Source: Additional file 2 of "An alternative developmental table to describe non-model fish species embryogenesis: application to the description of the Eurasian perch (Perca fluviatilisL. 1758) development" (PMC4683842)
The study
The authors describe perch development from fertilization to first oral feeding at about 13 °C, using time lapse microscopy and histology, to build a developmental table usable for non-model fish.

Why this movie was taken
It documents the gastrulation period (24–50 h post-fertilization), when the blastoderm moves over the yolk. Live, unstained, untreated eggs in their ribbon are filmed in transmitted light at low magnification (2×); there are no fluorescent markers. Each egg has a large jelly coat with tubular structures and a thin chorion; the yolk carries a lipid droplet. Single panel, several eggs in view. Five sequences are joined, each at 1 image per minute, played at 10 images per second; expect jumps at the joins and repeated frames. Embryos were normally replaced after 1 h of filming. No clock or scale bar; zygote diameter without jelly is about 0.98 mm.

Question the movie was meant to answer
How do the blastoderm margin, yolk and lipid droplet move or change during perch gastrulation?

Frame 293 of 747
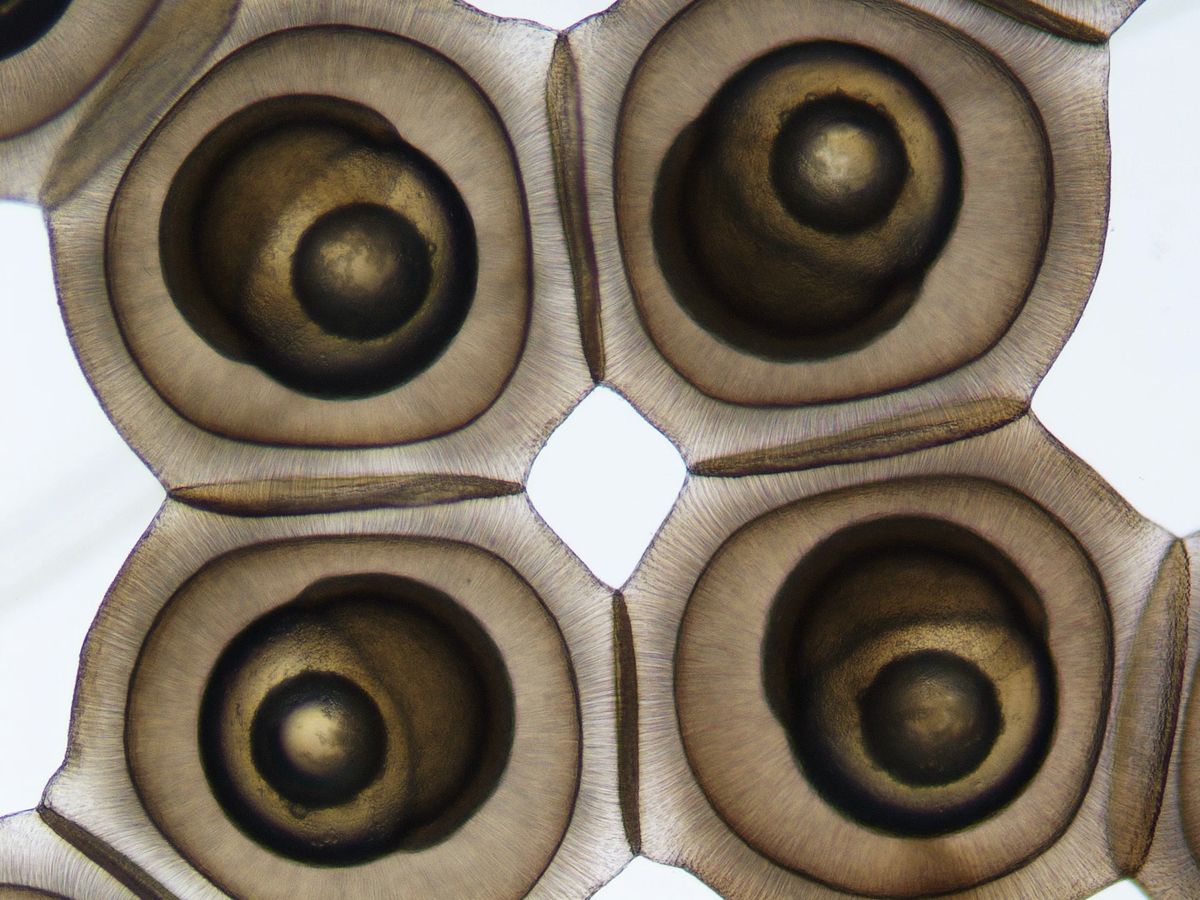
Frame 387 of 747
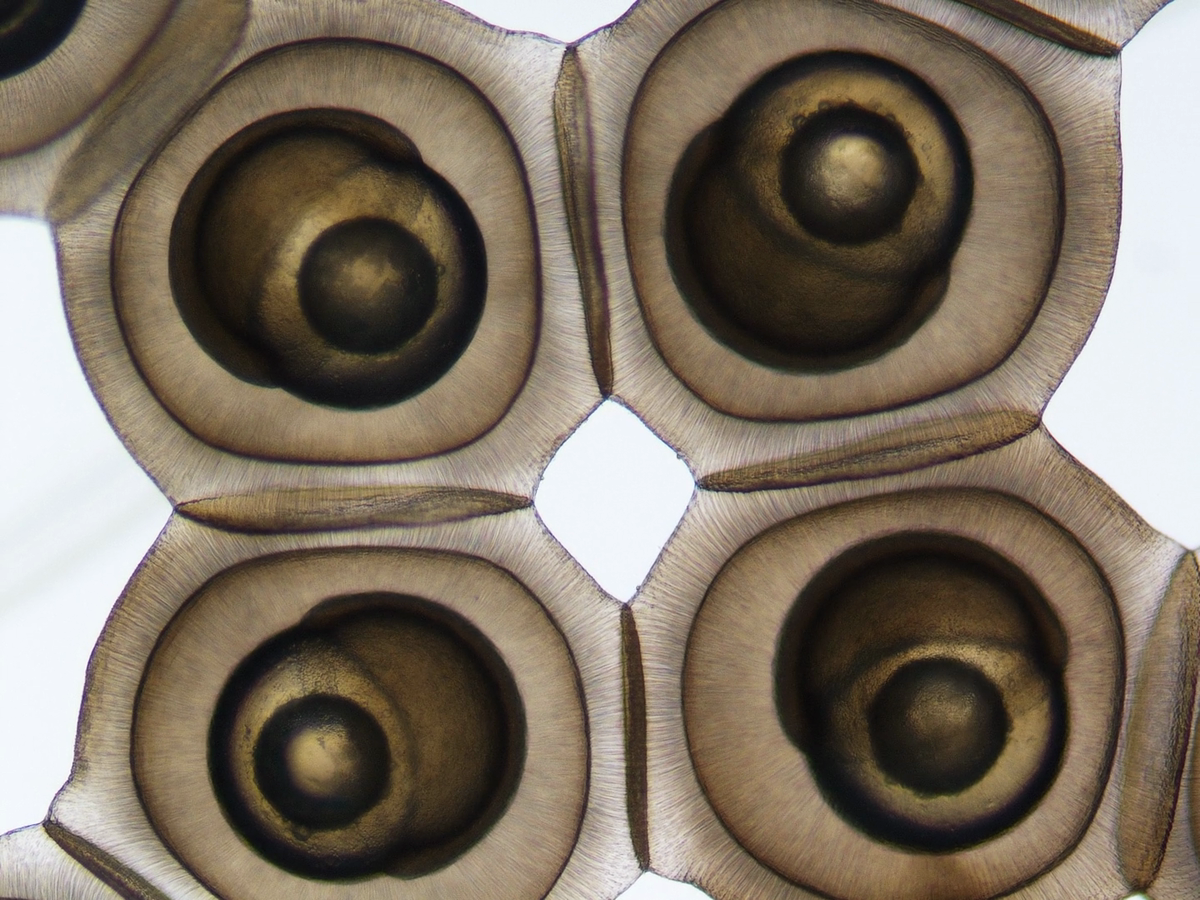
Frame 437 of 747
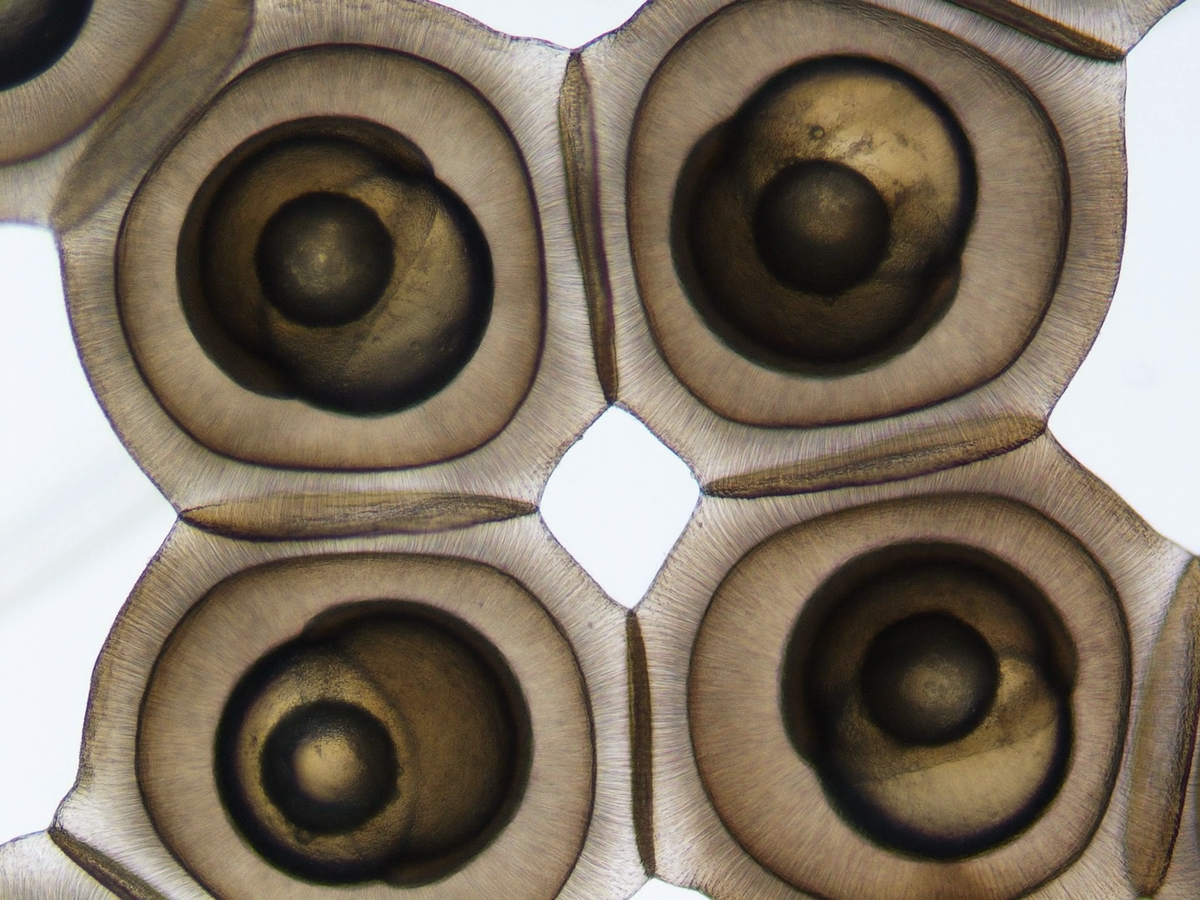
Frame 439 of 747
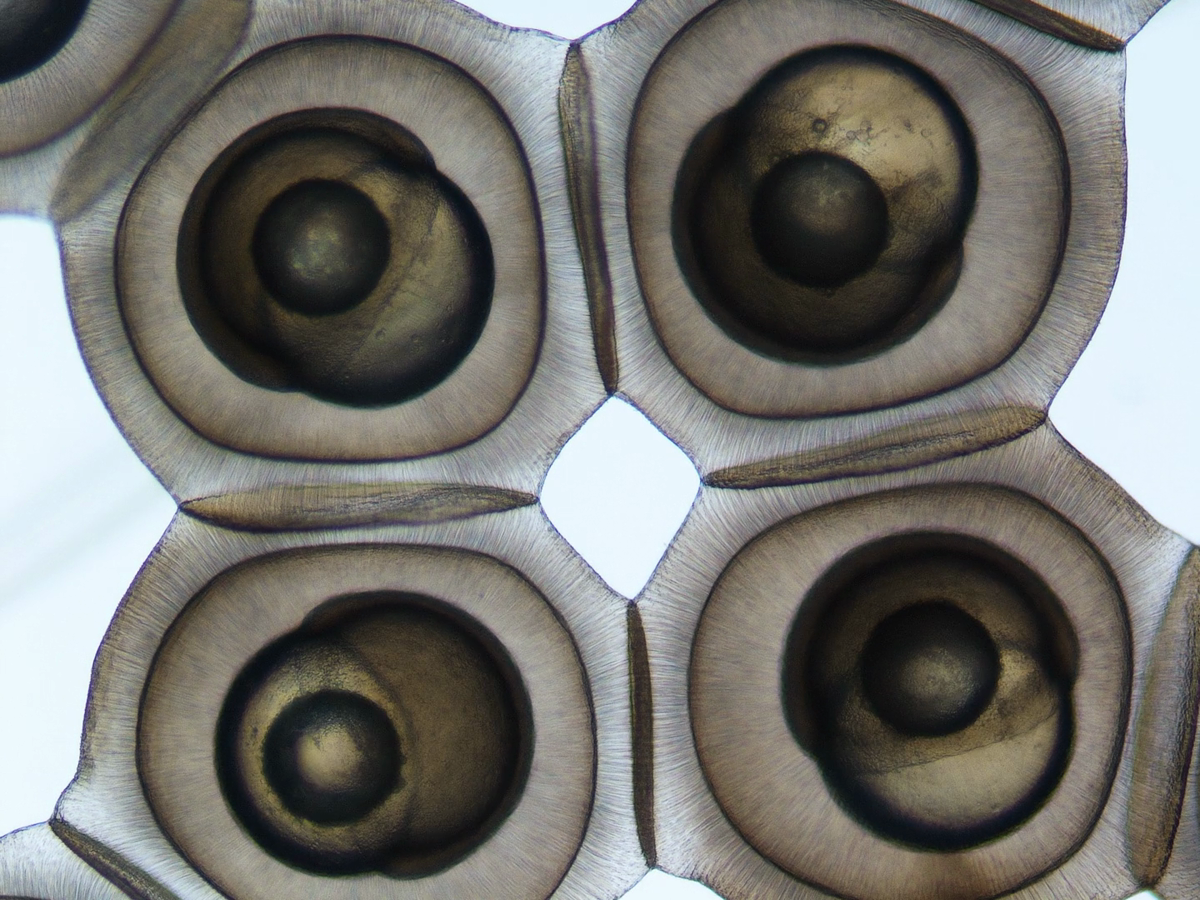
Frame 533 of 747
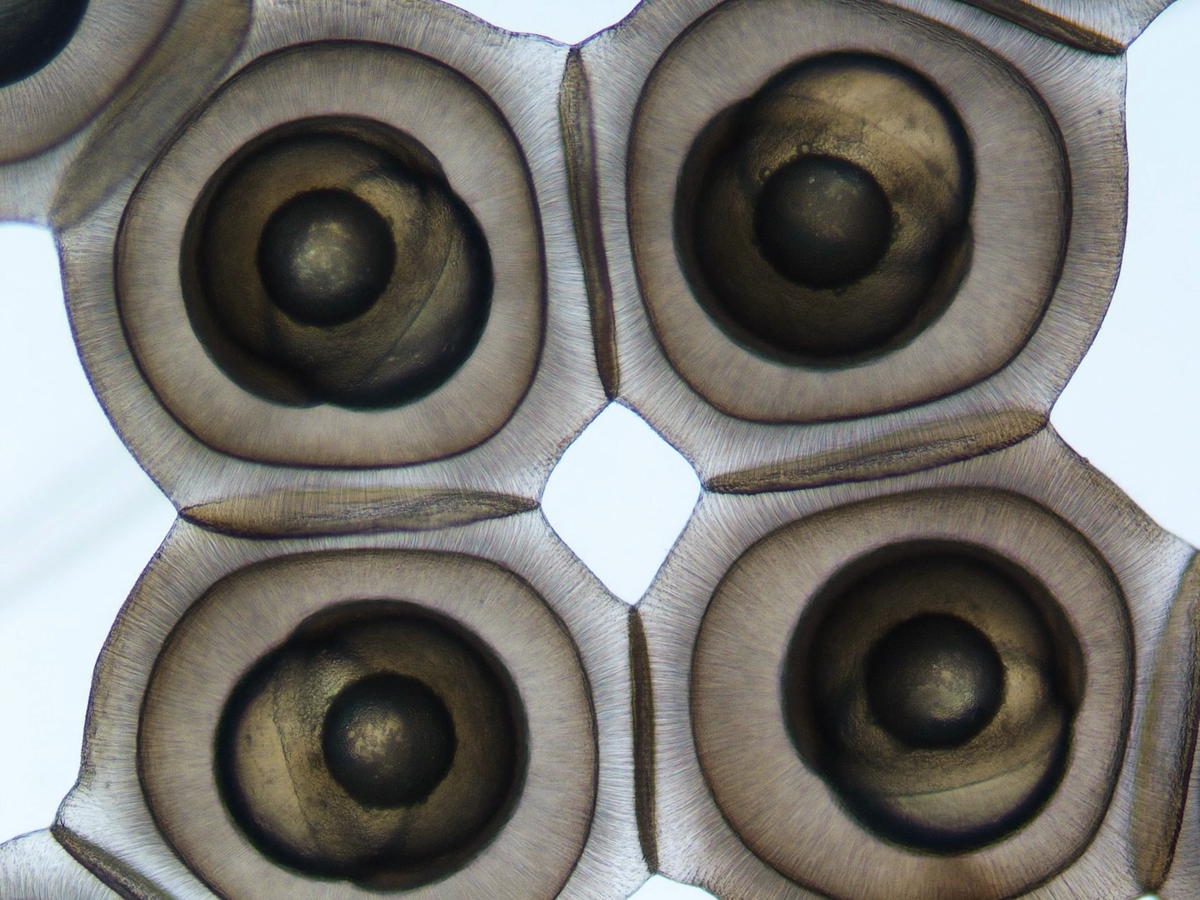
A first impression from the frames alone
Each lipid droplet makes one abrupt, irreversible slide midway through epiboly. After hours of little movement, each droplet travels about a fifth of the embryo's diameter toward the cell cap, mostly within 5–10 minutes, and never returns. The lower-right has moved by frame 405, the upper two move across 427–437, and the lower-left between 448 and 469. The margin and granular front do not swing with it, so the droplet moves through the yolk. All four do this at different clock times but at a similar stage, which looks like a stage-linked release rather than a disturbance of the ribbon. Inference: a cortical or cytoplasmic attachment holds the droplet off-centre until it yields. The background mentions no such event.

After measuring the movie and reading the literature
Perch oil droplet snaps under the cell cap
About halfway through the spreading of cells over the yolk, the large oil droplet in 4 of 4 filmed perch eggs slides within minutes toward and under the cell cap while the egg outline and the visible cell margin barely move, an abrupt event the source paper already describes as a sudden covering of the droplet after built-up tension.

What could not be tested comes first. No other movie covers this stage, nothing was perturbed, there is no side view, and the cell margin hidden by the droplet cannot be measured. The cause is therefore inference.

Perch eggs carry one large oil droplet in the yolk. During epiboly the cell cap spreads over the yolk. The first reader reported one sudden slide of each droplet toward the cap midway through this. That holds in 4 of 4 eggs. I tracked the droplets and removed drift using the jelly (overlay 14). They barely move for over two sequences; then each travels 52-63 pixels, 15-20% of egg length in the three eggs where length could be measured. Repeated frames indicate about 2.4 file frames per image, so the main slide takes about three to eight minutes; for the upper pair this is a minimum, because the last pixels fall at a join.

What jumps is the droplet. The rim moves at most 4 pixels and the flanks at most 9, the other way. The margin beside the droplet advances smoothly and stays in place in aligned close-ups. In one egg, small satellite droplets are clearly left behind. Patches on the cap gave poor, scattered matches and are not used. A local catch-up of the margin around the droplet, out of sight, remains possible. The droplets later creep back slightly, partly with a change in egg shape, so 'never returns' is too strong.

I think the buoyant droplet is held on the vegetal side and then released. It ends nearer the centre of the egg seen from above through an upright microscope. Squeezing by the germ ring, a tether, or unseen flow of yolk would each fit. Onsets at about 44, 50 and 51 minutes of one sequence and 7 minutes into the next share no single disturbance, but three are late in a filmed hour, so warming could affect timing. The cleavage movie is only a weak control.

The source paper already reports the event. Its caption says the margin slows at 50% epiboly 'before surrending suddenly the lipid droplet', and the discussion speaks of 'a very fast covering of the oil droplet as if tensions were accumulated before this covering and released quickly'. Fig. 3g-h shows before and after. Hake work, at a later stage, describes droplets floating freely in yolk, which supports buoyancy only by analogy. What is left is a modest correction: the droplet itself moves, with its distance and duration measured in four eggs.

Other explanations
1. Only the margin moves, over a still droplet (literal caption). Against in 4 of 4: droplet moves 52-63 px, flank margin <=9 px the other way. <5%. A hidden local catch-up of the margin around the droplet, in addition to the slide, is not excluded; about 25%.
2. Whole egg rolls. Against in 4 of 4: rim and flanks fixed; satellite droplets stay behind, clear in 1 egg, upper-right. <5%. Clear inner yolk flowing and carrying the droplet cannot be seen; the caption says the yolk rotates just afterwards. About 20%, and compatible with release.
3. Handling, light or temperature. Slides begin about 44, 50 and 51 min into sequence 3 and about 7 min into sequence 4: no shared moment. For the rival: three are late in a filmed hour and the fourth soon after a join, so lamp warming or join handling could influence timing. About 10-15%.
4. Splice or repeated frames. Against: the main part of all 4 slides lies inside a sequence; only the last 5-8 px of the upper pair fall near a join. <2%.

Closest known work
PMC4683842 (source, opened): same movie, same abrupt event at about 50% epiboly, same tension-and-release idea. Left as new: only the measurement that the droplet itself moves, with duration and distance, in 4 eggs. It cites walleye and logperch work on slow embryo rotation while cells cover the droplet; those originals were not opened. PMC10959951 (hake, opened): the droplet is free in the yolk, shifts up by buoyancy and is later trapped by a syncytial layer; later stage, and no sudden slide in the passages read. Zebrafish epiboly papers (PMC2652113, PMC12912265, PMC3744077) appeared in searches only and were not opened.

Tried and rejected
Rejected on measurement: whole-egg rolling, a still droplet overtaken by the margin, and a splice artefact. Failed measurements: first kymograph script gave no output (rerun as 25); cap patch matching unusable; upper-right edge fit wrong. Could not be tested: inner yolk flow, tether versus squeezing, buoyancy, temperature, margin hidden by the droplet, repeat in another gastrulation movie.

